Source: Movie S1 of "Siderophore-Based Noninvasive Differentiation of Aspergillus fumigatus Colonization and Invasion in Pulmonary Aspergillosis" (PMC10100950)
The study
The authors grow A. fumigatus (clinical isolate EI278) in flasks, measure its siderophores (secreted or stored iron chelators) by mass spectrometry over time, and look for the same molecules in urine and serum of patients.

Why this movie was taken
It accompanies the in vitro part. It opens with unstained bright-field microscopy of conidia (the small round cells); no fluorescent marker. Conidia were incubated at 37°C, shaken, in iron-limited minimal medium with glucose; for microscopy, the methods describe samples taken up to 10 h and fixed in formaldehyde. Whether the film is live or assembled from such samples is not stated. It is an edited presentation: it ends on a slide with a supernatant concentration chart (grey Fc, ferricrocin; orange TafC, triacetylfusarinine C; blue TafB, triacetylfusarinine B) and a patient table. No clock or scale bar is visible in the opening frame; frame interval unknown.

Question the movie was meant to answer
Does the appearance of the conidia change during incubation, how and when, and how do siderophore levels relate to growth stage?

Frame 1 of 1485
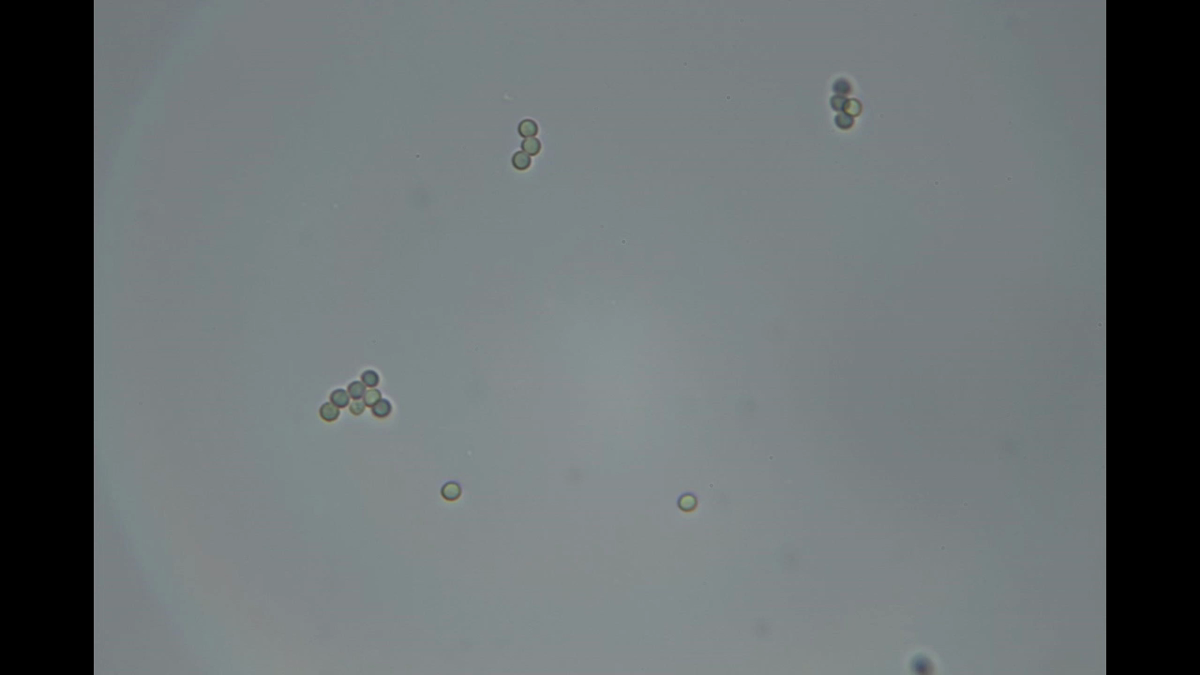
These are conidia of Aspergillus fumigatus, the airborne spores that start infection when inhaled, and they appear ungerminated here. Every cell in focus is round and smooth in outline, of similar size, with no germ tube. In other work, the resting conidium is described as a 2–3 µm cell walled by glucan and chitin, coated with melanin and a water-repellent layer of RodA hydrophobin rodlets. Water and glucose at 37°C break dormancy: the cell swells evenly, sheds or remodels that coat, then polarises its growth into a germ tube that becomes a hypha.

Growth needs iron for respiration and DNA synthesis, and this medium supplies little. The fungus is known to store iron inside its cells with ferricrocin and to secrete TafC to capture it outside, so the experiment asks at which growth stage these siderophores, and the related TafB, reach the medium.

Some conidia are single, while others touch in groups of three to about seven. The rodlet coat probably holds them together, though some groups could be remnants of spore chains. Differences in brightness between neighbours mostly reflect focal depth. With no scale bar or earlier frame, I cannot tell resting conidia from ones that have just begun to swell.

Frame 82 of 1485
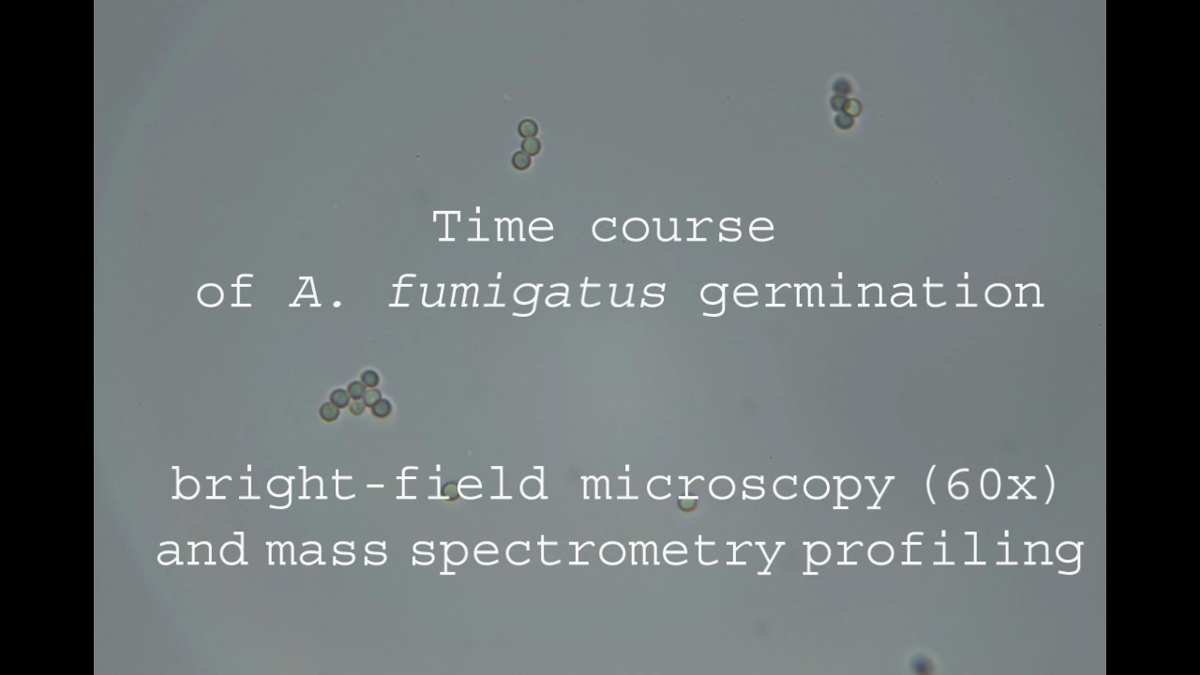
The conidia did not change over this interval: each stays round, with no germ tube, and none visibly swells or separates from its neighbours. The title that fades in over them calls the film a time course of germination paired with mass spectrometry, so these ungerminated cells are probably its starting stage.

The stillness says little about dormancy. Spores of this size, if loose in liquid, should jitter by Brownian motion, yet even the defocused cell, which lies at another depth and may not be resting on the glass, holds its place. This is most likely a held photograph, perhaps of a formaldehyde-fixed sample, although spores stuck to the glass would also keep still. Incubation time therefore cannot be read from the frame count here, and the lack of swelling is not evidence that the conidia are still dormant or starved of iron.

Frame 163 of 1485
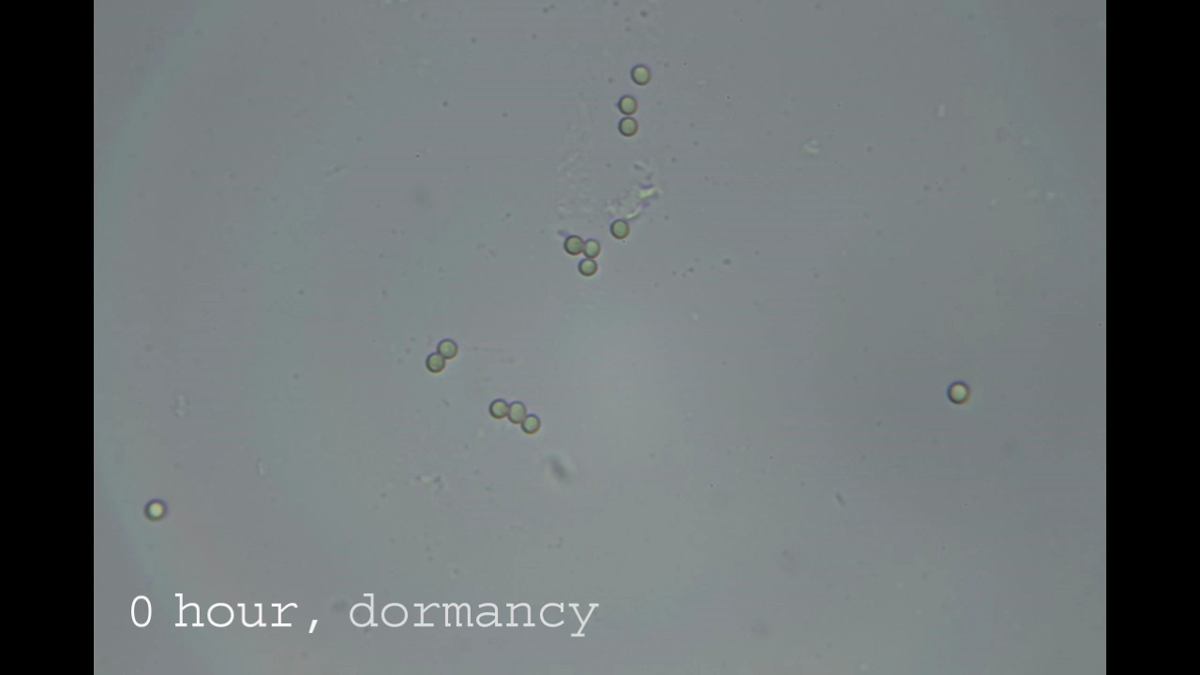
These conidia are the dormant baseline, captioned "0 hour, dormancy": each is a compact sphere with a smooth edge and no germ tube, and the cells are of nearly uniform size. In other work, dormant conidia have very low metabolism, a viscous cytoplasm rich in trehalose and mannitol, and stored mRNAs that allow a quick start once water and glucose arrive. Their iron reserve is known to be held mainly by hydroxyferricrocin, a derivative of ferricrocin, which refines my first note. They would therefore be expected to secrete little siderophore yet, though this image cannot show that.

This is a different field, so its single cells, pairs and trios do not show the earlier clusters breaking up. The title-field conidia were about the same size, supporting an early stage for them too. These cells also stay motionless, consistent with a fixed sample or still image. They provide the size reference for judging later swelling.

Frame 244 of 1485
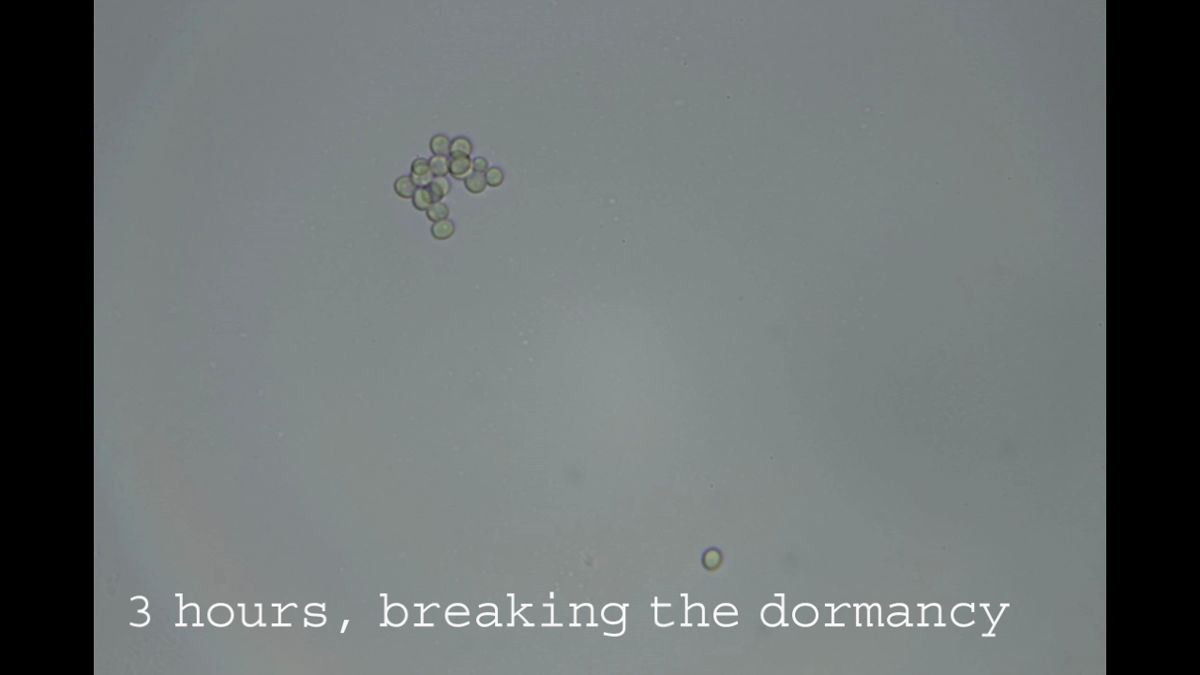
By the 3-hour sample, captioned "breaking the dormancy", the conidia have probably restarted metabolism but have barely changed shape. None has a germ tube. Several look slightly larger than the dormant cells, a few are no larger, and some, including the lone conidium, are slightly oval. If the magnification is the same, this suggests early, uneven swelling, although natural size variation and focus could also explain it.

In other work, conidia at this stage break down trehalose and mannitol, take up water, start translating stored mRNAs and loosen their wall, so much of the awakening precedes visible growth. Stored iron could supply the first respiratory enzymes, but the image cannot show its use.

About fifteen conidia form one overlapping clump. Swelling A. fumigatus conidia are known to stick together through exposed α-1,3-glucan as the rodlet coat is lost, but the dormant cells also touched, so one clump in a new field does not prove new adhesion. The cells stay motionless within this sample, so swelling is inferred between samples, not watched.

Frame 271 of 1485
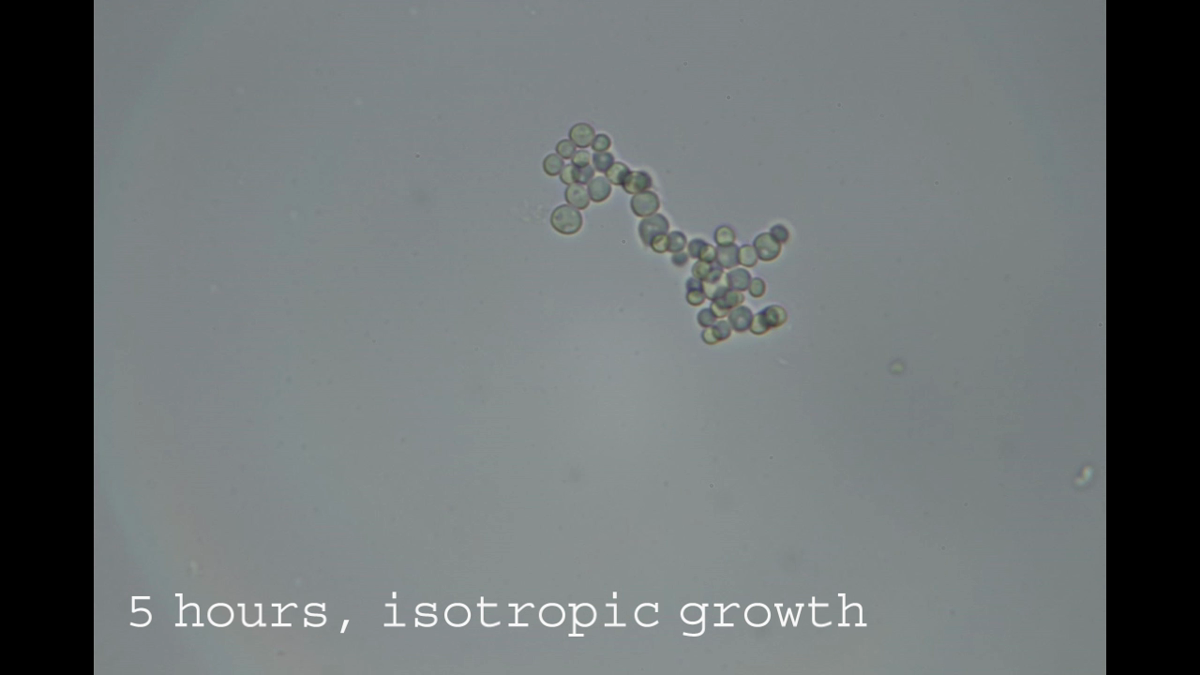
By the 5-hour sample, captioned "isotropic growth", part of the conidial population is clearly swelling. The largest cells are about 1.3 to 1.5 times as wide as typical 3-hour conidia, or roughly 2 to 3.5 times the volume if magnification is unchanged. They remain nearly round with no germ tube, so growth has not yet visibly polarised. In other work, turgor stretches the loosened wall while new glucan and chitin are inserted all around the surface.

Waking is uneven: many neighbours in the same aggregate are no larger than 3-hour cells, and probably lag in germination. Several large cells contain faint internal spots, perhaps vacuoles or granules.

About forty conidia form two clumps joined by a narrow bridge. This larger aggregate fits exposed α-1,3-glucan making swelling cells stickier, but one new field cannot establish a trend. Swelling should raise iron demand. In other work, ferricrocin synthesis and uptake at this stage seem to be set by development, with clear sensing of low iron beginning only from about 6 to 8 hours (PMC10269809); none of that is visible here.

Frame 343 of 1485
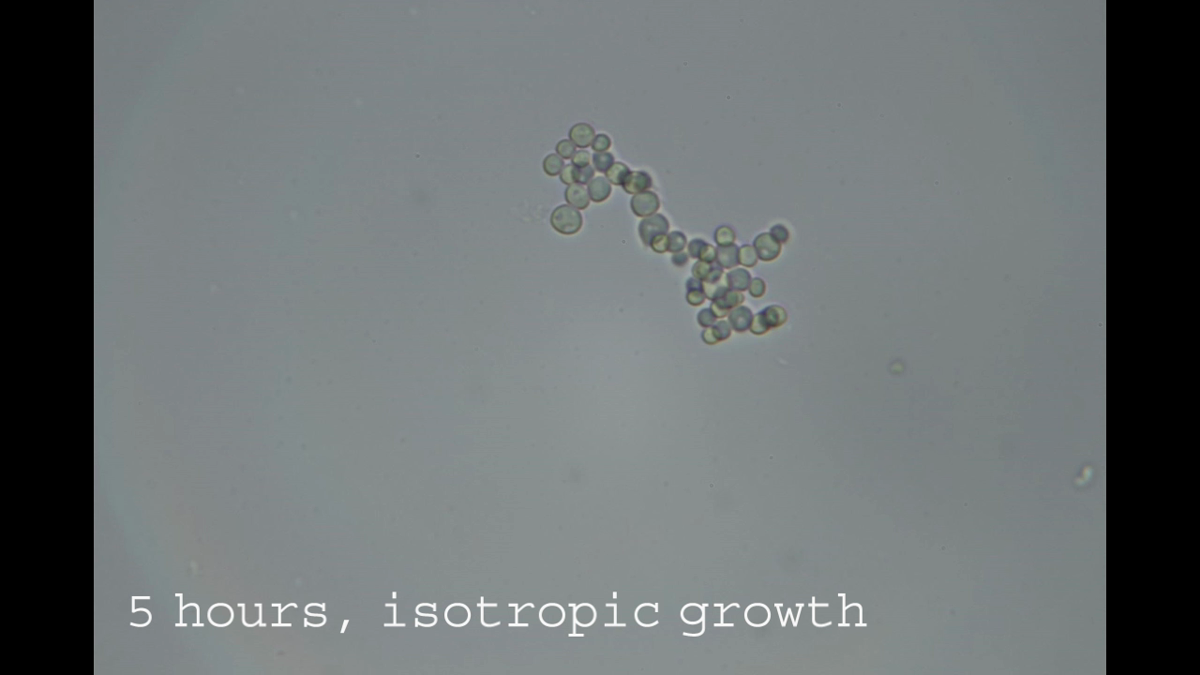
The swollen conidia did not change over this interval: none enlarges further, puts out a germ tube or shifts within the aggregate, and the faint spots inside the largest cells hold their places. In living, swelling cells such granules would be expected to jostle, so this again fits a held image of one 5-hour sample, and it does not mean that isotropic growth has paused.

The arrangement does bear on the uneven waking. Large and small conidia sit side by side in both clumps and along the bridge, and small ones also lie at the exposed edges, so poor access to glucose or iron inside the clump is unlikely to explain the lag. The conidia more probably differ in themselves, for example in maturity, stored reserves or wall state. Clumps that formed only recently in the shaken flask could also have mixed early and late wakers, and the image cannot separate these.

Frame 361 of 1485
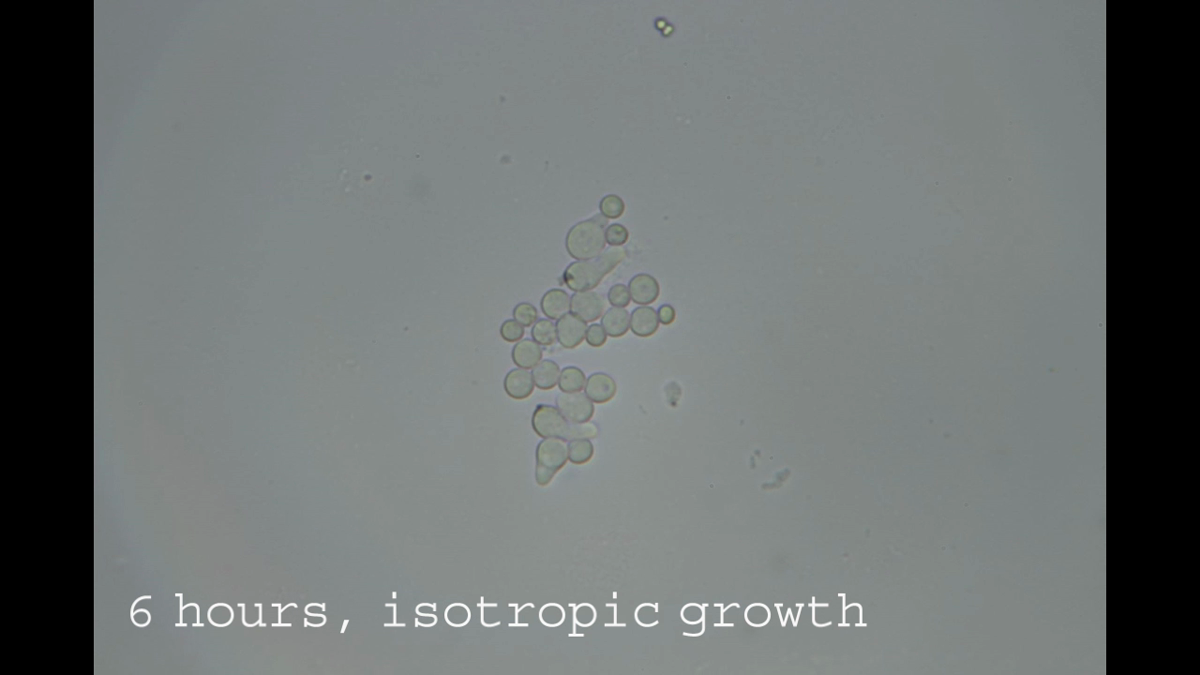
By the 6-hour sample, the leading conidia have moved beyond the captioned "isotropic growth": at least three have polarised and pushed out a short, blunt germ tube, the longest about as long as its cell is wide. The largest conidium may be starting one where it tapers toward a neighbour. In other work, Cdc42 and actin focus vesicle delivery and wall synthesis at one site, so turgor drives extension there.

Most of the other roughly twenty-five cells are still round, but more of them are swollen than at 5 hours, and a few remain near their earlier small size, so germination is still asynchronous. The caption therefore describes the majority.

Two tube-bearing cells carry a dark patch on the side away from the tube, possibly a remnant of the melanised outer coat. The swollen cells also look paler, which fits hydration and coat loss, though flatter packing and focus could contribute. Tip growth should raise iron demand, but siderophore release is not visible.

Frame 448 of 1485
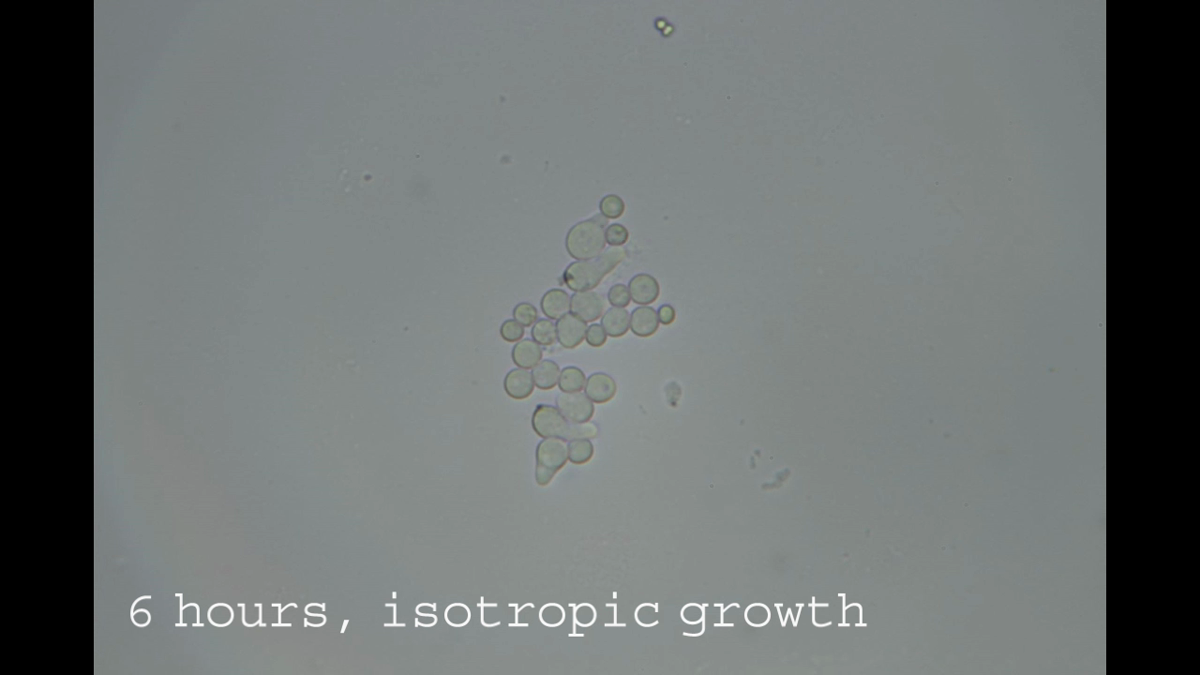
The germinating conidia did not change over this interval: no germ tube lengthens, no round cell polarises, and the aggregate keeps its arrangement. Living tubes might grow too slowly to show in a short recording, but the complete stillness again fits a held image of one 6-hour sample, so no tip growth rate can be taken from it.

The cells do suggest that swelling alone does not set the moment of polarisation. The smallest clearly tube-bearing conidium has a body about as wide as several neighbours that are still round, so some cells probably reach a similar size before their polarity machinery commits to a site. A tube hidden above or below a round cell could also explain this.

The three clear tubes point in different directions, two outward from the aggregate and one alongside neighbours, so nothing here suggests a shared directional cue. In a shaken flask, stable nutrient or iron gradients would be unlikely anyway.

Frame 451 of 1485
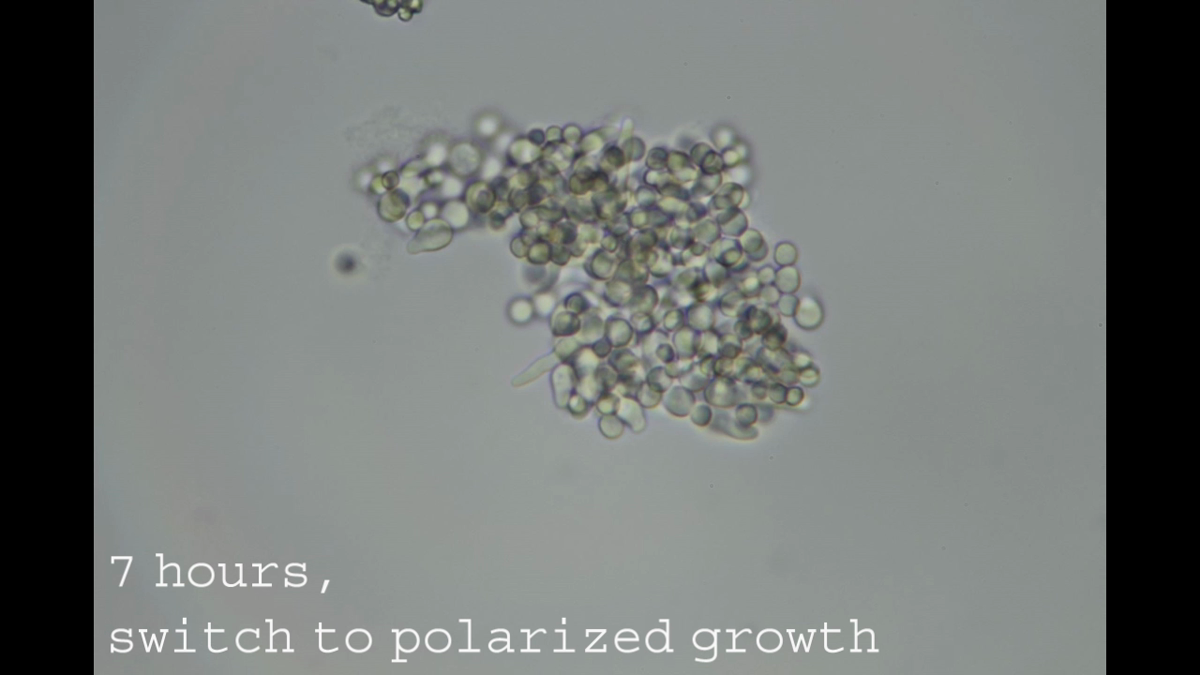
By the 7-hour sample, captioned "switch to polarized growth", more conidia are concentrating wall growth at one site, although the first tubes had already appeared at 6 hours. One cell at the aggregate's edge carries a slender germ tube about twice as long as a typical neighbour is wide, longer than any seen at 6 hours. Several other edge cells are pear-shaped or elongated, probably at earlier steps of the same transition. Many cells remain round, some still small, so germination stays asynchronous. Overlap hides tubes inside the clump, so I cannot estimate the germinated fraction.

Well over a hundred cells are stacked in layers, the largest aggregate so far. Besides α-1,3-glucan, germinating A. fumigatus is known to expose galactosaminogalactan, a sticky polysaccharide that could strengthen such clumps. One new field still cannot prove that clumping increased, and the darker cells here mostly reflect overlap, not melanin.

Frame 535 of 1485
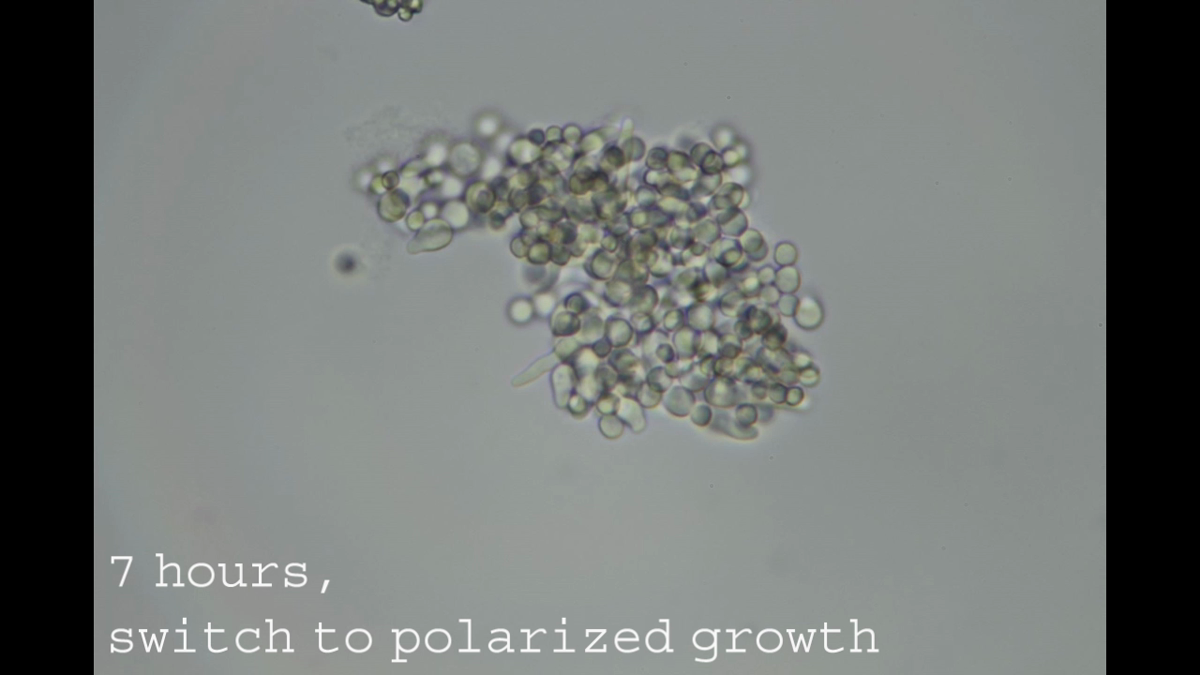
The germinating conidia did not change over this interval: the slender germ tube keeps its length, the pear-shaped cells stay at the same step, and no round cell polarises. As in the earlier samples, this fits a held image of one 7-hour sample, not a pause in tip growth.

The aggregate does add to the picture of the switch. A blurred projection at its far edge is probably another germ tube, and a third, partly out of focus, seems to curve along the margin instead of pointing outward. Two tubes therefore enter the medium and one hugs its neighbours, and tubes growing inward would be hidden by the stacked cells, so nothing here shows that conidia steer away from one another.

Small, round cells remain among the swollen ones, so some conidia still look barely swollen at 7 hours, and siderophore measured in the shared medium would average over several growth stages. A separate group, cut off by the edge of the field, shows only dark cells without visible tubes. At least one of these is smaller than a dormant conidium, so it may be shrunken or dead rather than slow to wake.

